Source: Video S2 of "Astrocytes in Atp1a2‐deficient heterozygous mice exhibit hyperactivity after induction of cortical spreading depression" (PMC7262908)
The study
The authors use two-photon calcium imaging in the cortex of living, isoflurane-anaesthetised mice to compare neurons and astrocytes in wild-type mice and in Atp1a2+/− mice, a model of familial hemiplegic migraine type 2 (one copy of the Na,K-ATPase α2 subunit gene is disrupted), when cortical spreading depression (CSD) is induced.

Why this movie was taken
It is the representative Atp1a2+/− recording; Video S1 is the wild-type counterpart. To induce CSD, 2 µL of 1 M KCl was put in a small skull hole 4.5 mm anterior to the centre of the imaging window, and imaging began immediately afterwards. Green: G-CaMP7, a calcium indicator in cortical neurons and astrocytes (brighter when calcium rises). Red: sulforhodamine 101, which labels astrocytes. One merged panel, depth 200 µm, field 508 × 508 µm. Acquired at one frame per 3 s for 30 min; printed clock 0 to 1800 s; played 12 times faster. About half of the file's frames seem to be repeats. Which side of the image is anterior is not stated.

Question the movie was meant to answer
Does calcium change in neurons and astrocytes of Atp1a2+/− cortex after KCl application, and if so when, where and in which cells?

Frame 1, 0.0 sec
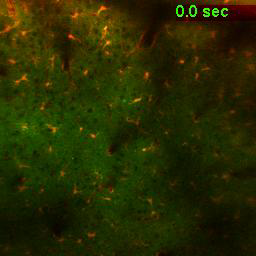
This field is upper cortex, probably layer 2/3, where astrocytes regulate the fluid around neurons and their synapses. SR101 marks scattered astrocyte bodies, some with short thick processes, and lines the walls of dark, unlabelled vessels, as expected of astrocyte endfeet. G-CaMP7 fills the space between them as a diffuse haze, mostly neuropil: fine dendrites, axons and astrocyte processes too small to resolve. The many small dark spots are probably neuronal cell bodies, dark chiefly because their nuclei contain little indicator.

Firing neurons release K+ and glutamate. In adult cortex, α2 Na,K-ATPase sits mainly in astrocytes, where it helps take up K+ and maintains the Na+ gradient that drives glutamate uptake; glutamate clearance may be its larger role (PMC3121757). With one gene copy disrupted, this clearance should have less reserve. The distant KCl tests that reserve: enough K+ can depolarise neurons, release more K+ and glutamate, and launch a self-propagating wave that floods cells with calcium. At the 2–5 mm/min known for CSD, a wave starting at once would need roughly one to two minutes to arrive.

For now the tissue looks at rest. G-CaMP7 is low, with no bright front or group of lit neuronal bodies. Its unevenness probably reflects indicator expression and shadowing by overlying vessels, although a single frame cannot exclude local activity.

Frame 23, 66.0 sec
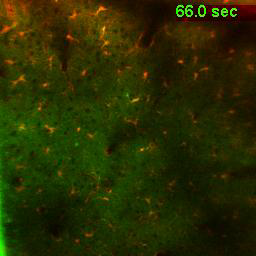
A calcium wave has just reached this patch of cortex, probably the leading edge of the CSD. At 66 s a continuous, intense band of G-CaMP7 spans the lower part of one side margin and extends furthest in at the corner. The front may be slightly oblique, but scanning a moving front line by line could produce the same lean. If it started at the KCl site at time zero, about 4.3 mm in 66 s would be an average of roughly 4 mm/min, within the known CSD range and too fast for K+ diffusing from the hole; its local speed cannot be judged until it has crossed some tissue.

Until 60 s the tissue stayed near rest. A few small spots brightened, including one near the middle and one on a small SR101-positive structure, but none spread to its neighbours. The bright band therefore probably reflects arriving collective depolarisation, with calcium entering through NMDA receptors and voltage-gated channels. It looks like a sheet, so neuropil is probably involved, but neuronal and astrocytic contributions cannot be separated. SR101-marked astrocytes ahead of it show no clear calcium rise, giving no sign yet that they lead the wave.

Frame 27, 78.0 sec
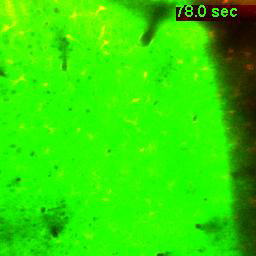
The calcium wave has now crossed nearly the whole field as a self-renewing front, recruiting almost every part of the neuropil. The front covers about 230 µm in each 6 s without slowing or dimming, roughly 2.3 mm/min. This fits CSD, in which depolarising cells probably release enough K+ and glutamate to ignite those ahead. It is slower than the average implied by a start at the KCl hole at time zero, so the wave may have started nearer the window, begun before the clock did, or slowed on the way.

At 72 s, a few SR101-negative, ring-shaped bodies light up within about 20 µm ahead of the edge; they are probably neurons with indicator excluded from the nucleus. SR101-marked astrocytes ahead still show no clear rise. Behind the front, G-CaMP7 stays near saturation, hiding any astrocyte contribution, though dark spots re-emerging in the earliest-invaded tissue suggest a slight decline from peak.

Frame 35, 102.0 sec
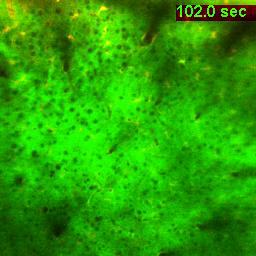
The wave has left the field, and the tissue behind it is beginning to bring its calcium down. The last strip was recruited by 84 s. Any one patch was engulfed within a few seconds, yet G-CaMP7 is still well above rest at 102 s. This slower fall fits ATP-dependent removal by plasma-membrane and ER pumps, while Na,K-ATPase probably works to restore the ion gradients.

Decline is patchy and does not simply follow arrival order: tissue near the last-invaded margin dims early while the centre stays intense. Uneven expression, vessel shadows and earlier saturation could produce some of this.

Many dark spots about 10 µm wide return within bright neuropil, mostly where dark spots lay before the wave. Their staying dark while surrounding calcium is high supports reading them as neuronal nuclei that exclude the indicator. One SR101-marked astrocyte stays bright in G-CaMP7 at 96–102 s as its surroundings dim, suggesting astrocytes join the calcium rise and some may outlast the neuropil, although its onset was hidden by saturation.

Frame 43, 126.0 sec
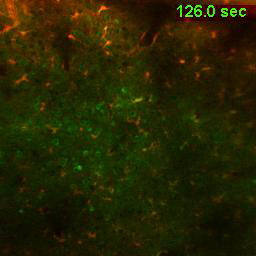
The neurons are probably repolarising. Once NMDA receptors and voltage-gated channels close, pumps can clear the calcium load faster than it enters. G-CaMP7 in the neuropil falls steeply between 108 and 120 s and is close to rest by 126 s, so most tissue was loaded for roughly 40 s, the last-invaded margin for nearer 35 s and the centre for nearly 50 s.

As the haze clears, SR101-negative neuronal bodies stand out as rings around dark nuclei. Some emerge by 114 s near the upper and lower margins, others through the centre at 120 s, and most fade by 126 s. This supports reading the dark spots as nuclei. The somata probably empty more slowly than thin processes because they have less membrane per volume, though loss of out-of-focus neuropil glow also unmasks them.

The SR101-marked astrocyte I singled out has lost most of its excess G-CaMP7, so its lead over the neuropil was brief. One elongated, double-labelled structure near the centre, perhaps an astrocyte process or endfoot, stands out again at 126 s, but it was about as bright before the wave, so it need not carry extra calcium. Whether the mutation slows recovery needs the wild-type comparison.

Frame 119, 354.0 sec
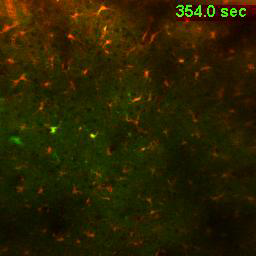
Astrocytes now become the active cells, while the neurons stay quiet. By 168 s the neuronal rings have faded, and neuropil G-CaMP7 settles about a fifth below its pre-wave level while SR101 does not dim with it. That fits a silenced cortex after CSD, as known from other work (PMC8047013), though lingering acidity could also quench the indicator. SR101-marked astrocytes then flare at scattered times: one by 156 s, small processes around 168–276 s, and several cells at 294–312 s, two of them branching. One of these two is dim again by 330 s; by 354 s the other still glows in its soma as its branches fade, while a separate branched astrocyte, which had flickered at 228–246 s, has lit up strongly.

Scattered timing and dark cells between them argue against a second CSD or a spreading astrocyte wave. In other mice, SR101-marked astrocytes begin similar unsynchronised events about three minutes after the wave (PMC8037646). Each cell probably releases calcium from its own ER through IP3 receptors, perhaps driven by lingering glutamate or ATP. Reduced α2 pump activity could also overfill those stores by weakening sodium–calcium exchange, but this recording cannot test that. Flares look larger than the small spots before the wave, though that baseline lasted only about a minute.

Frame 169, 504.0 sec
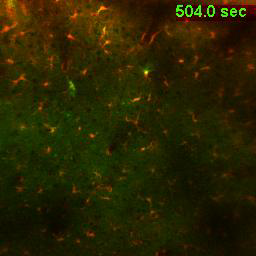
Astrocytes keep signalling as individual cells, while neuropil G-CaMP7 stays low and no second wave appears. The branched astrocyte that had just lit up at 354 s is bright through soma and branches by 360–378 s. The branches then dim, but the soma stays raised until about 480 s and is near rest by 504 s. The other astrocyte, whose soma was still bright at 354 s, loses that signal by about 402 s, while a small SR101-poor spot beside it lingers slightly longer. An elongated structure with weak SR101, perhaps an astrocyte process or endfoot, dark until now, brightens by 396 s and remains lit; another SR101-marked astrocyte joins by 456 s, with fine branches glowing around it, and is still bright at 504 s. Two small spots flash only around 468–480 s.

These signals probably reflect local ER release, with soma and processes partly independent. Some last two minutes, longer than the roughly 40 s neuropil load, so store-operated entry or repeated release may sustain them. Nearby astrocytes mostly stay dark, arguing against coordinated spread through gap junctions or ATP.

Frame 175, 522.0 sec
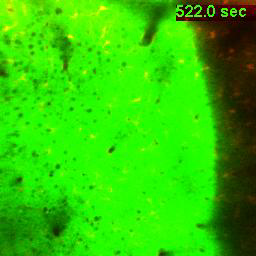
A second calcium wave, very probably another CSD, is sweeping through cortex that had been quiet since the first. Neuropil G-CaMP7 is low at 504 s, yet a near-saturated front has entered by 510 s and covers most of the field by 522 s, roughly 444 s after the first arrived. The neurons must therefore have restored enough of their ion gradients to depolarise together again. KCl lingering at the hole probably relaunched the wave, though a wave circling back is possible.

The front advances about 165 µm per 6 s, or 1.7 mm/min, against 2.3 mm/min before. Incomplete recovery could slow it, as could a different path through the imaging plane.

SR101-marked astrocytes ahead mostly stay dark until engulfed. The two structures already glowing do not recruit neighbours, so astrocyte flares seem unlikely to have triggered this wave locally. Behind the front, dark nuclei reappear as the early-invaded neuropil begins to fall from its peak. The wild-type counterpart also produces a second wave, sooner (342 s after its first) and slowed to about the same speed, so recurrence by itself does not point to reduced α2 pump activity.

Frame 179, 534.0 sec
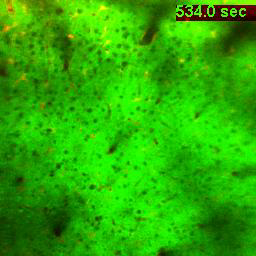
The second wave has recruited the whole field, and the tissue is beginning to lower its calcium. The last strip of neuropil is engulfed by 528 s, as expected at the front's earlier speed. By 534 s, tissue invaded about 24 s before has clearly dimmed, and the dark neuronal nuclei stand out across most of the field. Calcium removal has probably overtaken entry as the depolarisation-opened channels close or inactivate, but G-CaMP7 remains far above rest, so recovery is incomplete.

The centre again stays brightest while tissue near the last-invaded margin dims early, much as in the first wave. That repetition makes fixed differences in expression, vessel shadowing or local tissue properties more likely than a random pattern of recovery.

Astrocytes vary: one branching SR101-marked cell in early-invaded tissue loses G-CaMP7 along with its surroundings, whereas several others still show both labels. So far, no astrocyte clearly outlasts the neuropil, though overlapping neuropil glow could hide this.

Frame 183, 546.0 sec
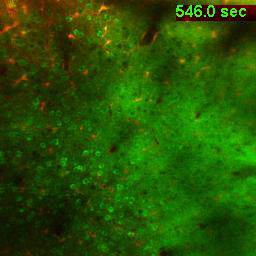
Recovery now crosses the cortex as a front of its own, following the wave. Where the second wave entered first, neuropil G-CaMP7 drops steeply between 540 and 546 s to a low level, while the opposite half, recruited last, is still raised. Each patch probably holds its calcium load for a similar time, about 30–35 s here, then repolarises and lets pumps win. That weakens my emphasis on fixed local differences: arrival order largely sets the decline, with patchiness on top.

SR101-negative neuronal bodies switch from dark holes in bright neuropil to rings around dark nuclei. The first faint rings appear at 540 s in the earliest-clearing corner, and many more follow at 546 s, up to the edge of the still-loaded tissue. Somata thus again seem to clear a few seconds after fine processes.

Many SR101-marked astrocytes on the recovered side lose most of their G-CaMP7. A few branching ones near the upper margin keep both labels, possibly from prolonged store release, but amid rings it is too early to say they outlast the neurons.

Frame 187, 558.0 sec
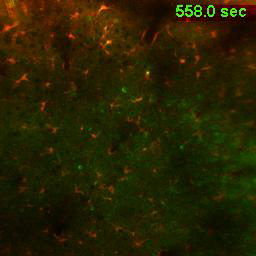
The second wave's calcium load is now almost gone, as the recovery front has swept through the rest of the cortex. By 552 s neuropil G-CaMP7 stays high only near the last-invaded margin, and by 558 s just a faint residue remains there. The recovery edge moved very roughly 170 µm in 6 s, close to the invasion speed. This supports each patch repolarising after a similar delay, about 30 s at this late margin, so pumps win in the order the tissue was recruited.

Neuronal somata follow: at 552 s the rings fill the centre, where there was bright neuropil at 546 s, and by 558 s only a few remain. At least three of these stragglers were also among the last to clear after the first wave, at 132 s, so slow clearing seems to be a stable property of those neurons, perhaps more calcium entry, more indicator or weaker extrusion.

Most SR101-marked astrocytes, including most near the upper margin, have lost their excess G-CaMP7, so they did not broadly outlast the neurons. One SR101-marked astrocyte above the centre is an exception: it had been glowing since 456 s, before the wave, and stands out again at 558 s, so its own signal either persisted beneath the neuropil glow or resumed.

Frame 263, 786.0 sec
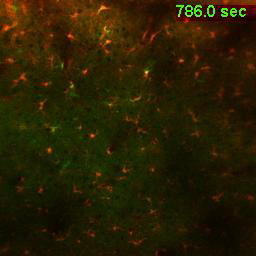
The cortex has returned to the state that followed the first wave: neurons are quiet while single astrocytes signal. By 600 s the last neuropil G-CaMP7 and neuronal rings have faded, and no third wave is seen by 786 s.

An SR101-marked astrocyte in the early-invaded half flares through soma and branches from 696 s and is largely dim by 756 s; it is the same branched cell that flared after the first wave, so some astrocytes respond repeatedly. Another, in late-invaded tissue, is raised from about 714 to 762 s. By contrast, the weakly SR101-positive structure that was lit before the second wave glows again from 594 s onward, and the astrocyte above the centre that stood out at 558 s is often bright and has a fine halo by 786 s. They may release calcium repeatedly or sustain it through store-operated entry.

Neighbours mostly stay dark, so each cell probably draws on its own ER stores. Its return after both waves suggests CSD promotes this activity, perhaps through residual transmitter or ATP, as does the raised event rate seen after CSD in other mice (PMC8037646), though the brief baseline here leaves spontaneous signalling possible.

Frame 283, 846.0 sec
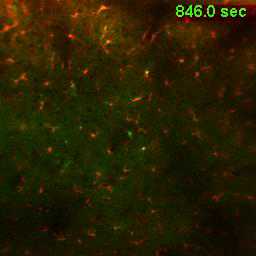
Single astrocytes keep signalling while the neurons stay quiet, with neuropil G-CaMP7 low and no third wave. The clearest event is in an SR101-marked cell near the lower margin: its soma is dark at 804 s, bright at 816 s, joined by its branches at 828 s, then fading by 840 s and nearly at rest by 846 s. Calcium release thus probably began in or near the soma and spread outward through IP3 receptors, which calcium itself helps open, before ER and plasma-membrane pumps cleared it within about 30 s. Neighbouring astrocytes did not follow.

Another astrocyte, near the side margin, flares only around 804 s. At 846 s two small structures near the centre light up: one has SR101, but the other shows little, so it could be a fine astrocyte process or part of a neuron.

The long-lasting spot above the centre stays bright but loses its halo, and the weakly SR101-positive structure dims, so neither signal is fixed.

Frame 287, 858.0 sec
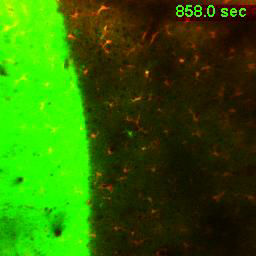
A third calcium wave, very probably another CSD, is invading the cortex. Neuropil G-CaMP7 is at rest at 846 s, but a near-saturated front has entered by 852 s and covers about a third of the field by 858 s. It comes roughly 342 s after the second wave's arrival, against 444 s between the first two, so neurons regain enough ionic gradient to depolarise together within that shorter gap. Residual KCl probably drives the repetition.

The front advances about 135 µm in 6 s, or 1.4 mm/min, after 2.3 and 1.7. This progressive slowing fits incomplete recovery of excitability or gradients, though propagation direction could contribute.

SR101-marked astrocytes ahead show no collective rise. The lower-margin astrocyte that had just flared lies ahead of the front and stays dim, while the small G-CaMP7-bright structures near the centre recruit no neighbours, so local astrocyte flares again seem unlikely to be the trigger. In the earliest-invaded corner, patchy dimming suggests calcium is already falling from its peak.

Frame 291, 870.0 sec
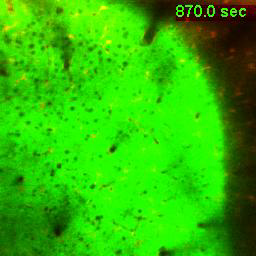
The third CSD keeps propagating steadily, recruiting most of the field while the tissue behind it starts lowering its calcium. The front gains about 138 then 134 µm per 6 s, still near 1.4 mm/min. Each wave therefore seems to hold its own pace here, and the slowing is between waves, as expected if excitability is set by how fully the tissue has recovered.

The front has become bowed: its middle leads, while near the upper margin G-CaMP7 barely advances between 864 and 870 s and is notched at a dark vessel lined by SR101-marked endfeet. The wave may be skirting the vessel or entering less excitable tissue, but shadowing and weak expression could also hide recruited cells there.

By 870 s dark neuronal nuclei reappear across much of the early-invaded half, and the first-invaded corner has dimmed most, so decline again broadly follows arrival. SR101-marked astrocytes ahead show no collective calcium rise, and saturated neuropil now hides the small structures that were active near the centre.

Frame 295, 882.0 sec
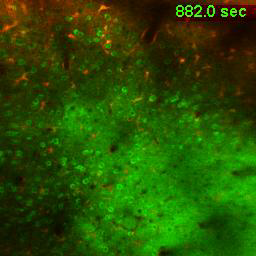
The third CSD is ending unevenly: it reaches the last-invaded margin through the middle and lower cortex by 876 s, but seems to fail in the adjoining upper corner. Neuropil there stays near rest at 876 and 882 s, with no neuronal rings left behind, although the second wave recruited the whole field. The notch I tentatively linked to the vessel was probably the start of this failure, perhaps because that tissue was still refractory, though a brief rise between samples could be missed.

Recovery corrects my claim that decline follows arrival. Beside the spared corner, tissue bright at 870 s already shows SR101-negative rings in dim neuropil at 876 s, a load of roughly 12 s or less, whereas early-invaded cortex held its load for about 25–30 s. Depolarisation was probably briefer there, with K+ perhaps diffusing into the unrecruited corner.

By 882 s neuropil stays raised mainly from the centre to the lower late-invaded side, with rings across the cleared tissue. Most SR101-marked astrocytes near the upper margin have lost their excess G-CaMP7.

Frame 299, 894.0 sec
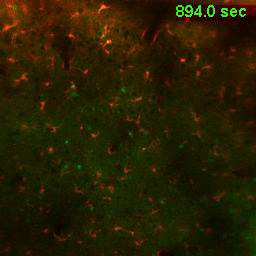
The cortex has almost finished clearing the third wave's calcium, with neurons again emptying after the fine neuropil. By 888 s neuropil G-CaMP7 stays high only toward the lower late-invaded corner, and SR101-negative rings fill the centre and lower cortex that was bright at 882 s. By 894 s nearly all the rings have gone and only a faint residue remains at that margin. Much of the late-invaded tissue thus held its load for only about 15–23 s, against about 30 s in the second wave, probably because depolarisation was weaker or shorter, though 6 s sampling limits precision.

The spared upper corner stays near rest and never shows rings. This supports true propagation failure there over delayed recruitment.

Most SR101-marked astrocytes lack excess G-CaMP7, so they again do not broadly outlast neurons. The weakly SR101-positive structure near the early-invaded half's upper centre keeps a small glow, possibly local store release. A few neuronal somata are still slow to clear, and several are the same cells that cleared last after both earlier waves, which again points to a stable difference in how those neurons load or extrude calcium.

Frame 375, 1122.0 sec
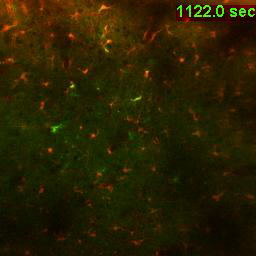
Astrocytes again take over signalling after the third CSD, this time with several active together. Neuropil G-CaMP7 is low and no fourth wave is seen by 1122 s. The field is still quiet at 906 s; at 912 s two SR101-marked cells flare at once, more join by 930 s, and at 936 s about five cells glow with several smaller patches, most in early-invaded cortex, so "one cell at a time" no longer fits. SR101-marked cells between them stay dark, favouring a shared trigger, perhaps residual glutamate or ATP, over cell-to-cell spread.

Their durations differ. A compact SR101-marked soma is back near rest by 978 s, while a bushy cell first loses its fine processes and then its core by 1044 s. The branched astrocyte that had flared after both earlier waves lights again, dims around 960–1008 s, rebrightens by 1020 s and is still lit, which fits repeated ER release and refilling. The elongated, double-labelled structure near the centre is intense from 930 to 1104 s before falling, perhaps sustained by store-operated entry. A few other cells flare later, between 954 and 1098 s.

This third recurrence strengthens the link to CSD. Few flares appear in late-invaded or spared cortex, but weaker indicator expression there could explain that.

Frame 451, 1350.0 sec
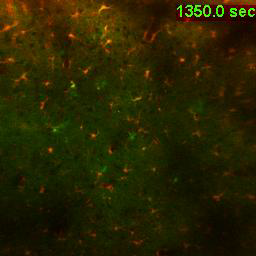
The astrocytes' activity after the third CSD is subsiding, while the neurons stay quiet. The branched SR101-marked astrocyte that was still lit loses its somatic G-CaMP7 by 1164 s and is nearly at rest by 1200 s; its soma recovers only a weak glow by 1350 s. The elongated structure near the centre is also back near its resting level. ER and plasma-membrane pumps are thus probably outpacing release as glutamate or ATP left by the wave is cleared.

Signalling does not stop: two brief flares, one on an SR101-marked cell at the early-invaded margin, appear at 1128–1152 s, a small SR101-poor spot near that margin follows at 1152–1164 s, and a faint halo forms beside a tiny spot at 1350 s. Weak patches also glow in late-invaded cortex, so that tissue is not silent. The weakly SR101-positive structure stays bright throughout. Because it was dark until 396 s, this is more likely sustained or repeated calcium release than steady autofluorescence.

No fourth wave appears 498 s after the third arrived, already longer than either earlier gap. KCl at the hole has probably dispersed, or the tissue has become harder to ignite.

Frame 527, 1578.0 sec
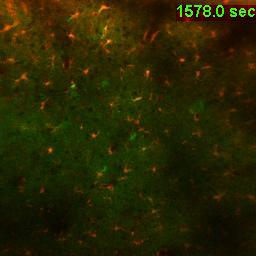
The cortex is settling into quiet neurons with weak, local astrocyte signalling. Neuropil G-CaMP7 shows no bright front, no neuronal rings appear, and no fourth wave is seen by 1578 s, 726 s after the third arrived. That further favours a spent KCl stimulus or harder-to-ignite tissue, without separating them. Resting neuropil G-CaMP7 climbs slowly back toward its level before the first CSD, perhaps as spontaneous activity or tissue pH recovers.

The branched astrocyte's weak somatic glow is gone by 1392 s, returns faintly at 1464 s, and is gone again from 1500 s, while faint signal lingers around its branches. This fits brief ER release and refilling with a failing drive. A small spot in the lower early-invaded half is bright only at 1464 s, so its calcium rise is short and recruits no neighbours. Another, in lower late-invaded tissue, fades after 1464 s.

The weakly SR101-positive structure dims by 1518–1542 s and largely recovers by 1566 s, which fits fluctuating calcium, although a slight focus shift could contribute. SR101-poor patches near the centre, weak or absent before the third CSD, persist or strengthen, perhaps fine astrocyte processes holding calcium raised.

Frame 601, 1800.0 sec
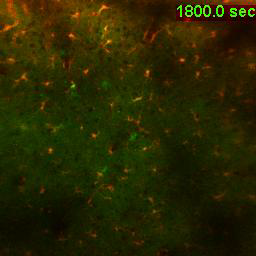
The cortex ends the recording with quiet neurons and only weak, local calcium signals. No neuronal rings appear, and no fourth wave is seen by 1800 s, about 948 s after the third arrived. Resting neuropil G-CaMP7 has regained most, but not all, of its level before the first CSD, as expected if activity returns slowly. No SR101-marked astrocyte visibly flares through soma and branches. The drive left by the third CSD has probably largely dissipated.

The diffuse patch in late-invaded cortex fades between about 1692 and 1764 s, fitting slow clearance of raised calcium, though a small focus shift could contribute. The SR101-poor patches near the centre stay bright or still brighten. They were weak or absent before the third CSD, so high expression alone does not explain them; they are probably processes or cells with lastingly raised calcium. The weakly SR101-positive structure also stays bright.

Overall, three CSDs recruited neurons en masse, each followed by scattered astrocyte signalling. The wild-type recording also shows three waves that slow in the same way and a third that spares a corner, so this repetition cannot be attributed to reduced α2 pump activity. Calcium loads last about a fifth to a quarter longer here, but that is one animal of each kind.

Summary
In cortex, active neurons release K+ and glutamate, and astrocytes clear both, partly through α2 Na,K-ATPase. When release outruns clearance, depolarisation can spread from cell to cell as CSD. Here G-CaMP7 stayed low until three calcium waves, very probably CSDs, arrived at about 66, 510 and 852 s. Each engulfed neuropil and neurons, at roughly 2.3, 1.7 and 1.4 mm/min. The first two recruited the whole field, but the third seemed to fail in one corner (876–894 s). Most tissue stayed loaded for about 42 s, then 33 s, then 25 s (only about 11–16 s beside the spared corner). Pumps probably then outpaced entry, fine neuropil clearing before neuronal somata, which stood out as rings around dark nuclei; several of the slowest somata were the same after all three waves. Between waves neurons were quiet and resting neuropil G-CaMP7 sat below its starting level, recovering slowly by 1800 s, while scattered SR101-marked astrocytes flared, probably from ER stores. This activity subsided after about 1150 s, and no fourth wave was seen, perhaps because KCl had dispersed or the tissue resisted ignition.

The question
Yes, calcium changes, and the movie shows clearly when and where. Waves cross the field at 66–84, 510–528 and 852–876 s, the third sparing one corner. Neurons clearly take part: SR101-negative rings appear at 114–126, 540–552 and 876–888 s. Astrocytes are answered only partly. Their separate flares are clear between waves (156–504, 594–846 and from 912 s), but saturated neuropil hides their response within each wave. They show no collective rise ahead of the front and do not broadly outlast neurons. KCl is the likely trigger, though there is no vehicle control. The wild-type recording also has three waves (72, 414, 666 s), with nearly the same successive speeds and a third that spares a corner. It differs in shorter gaps, shorter loads (about 34, 27 and 21 s) and a weaker burst of flares after the third wave. One animal of each kind cannot show what the mutation changes; another FHM2 mouse had faster CSD but unchanged duration and no more repeats (PMC3121757).

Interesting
1. Successive waves slow, calcium loads shorten, and the third stops short, in both genotypes. Cortex may be left partly refractory by incomplete ionic or metabolic recovery; modelling shows that a long refractory period can slow a wave or make it bypass an area (PMC3882242). I am confident of the trend but not its cause. Testing: vary the interval between KCl doses while recording extracellular K+ and DC potential in both genotypes.

2. Each calcium load lasts about a fifth to a quarter longer here than in the wild-type recording, though the waves travel equally fast. Slower glutamate or K+ clearance could prolong depolarisation without changing propagation. I am fairly sure of the difference between these two recordings, but saturation and one animal each make the genotype link a guess. Testing: many animals, an unsaturated indicator and a glutamate sensor.

3. Astrocytes flare separately after each wave, most widely after the third, and one branched cell flared after all three. Residual glutamate or ATP may drive ER release; similar unsynchronised events, at about three times the baseline rate, are known after CSD in other mice (PMC8037646). I am sure of the flares, less that CSD causes them: the baseline lasted one minute, and wild-type astrocytes flared even before its first wave. Testing: long baselines, astrocyte-restricted indicator, IP3R2 knockout, and mGluR5 or P2Y1 blockers.

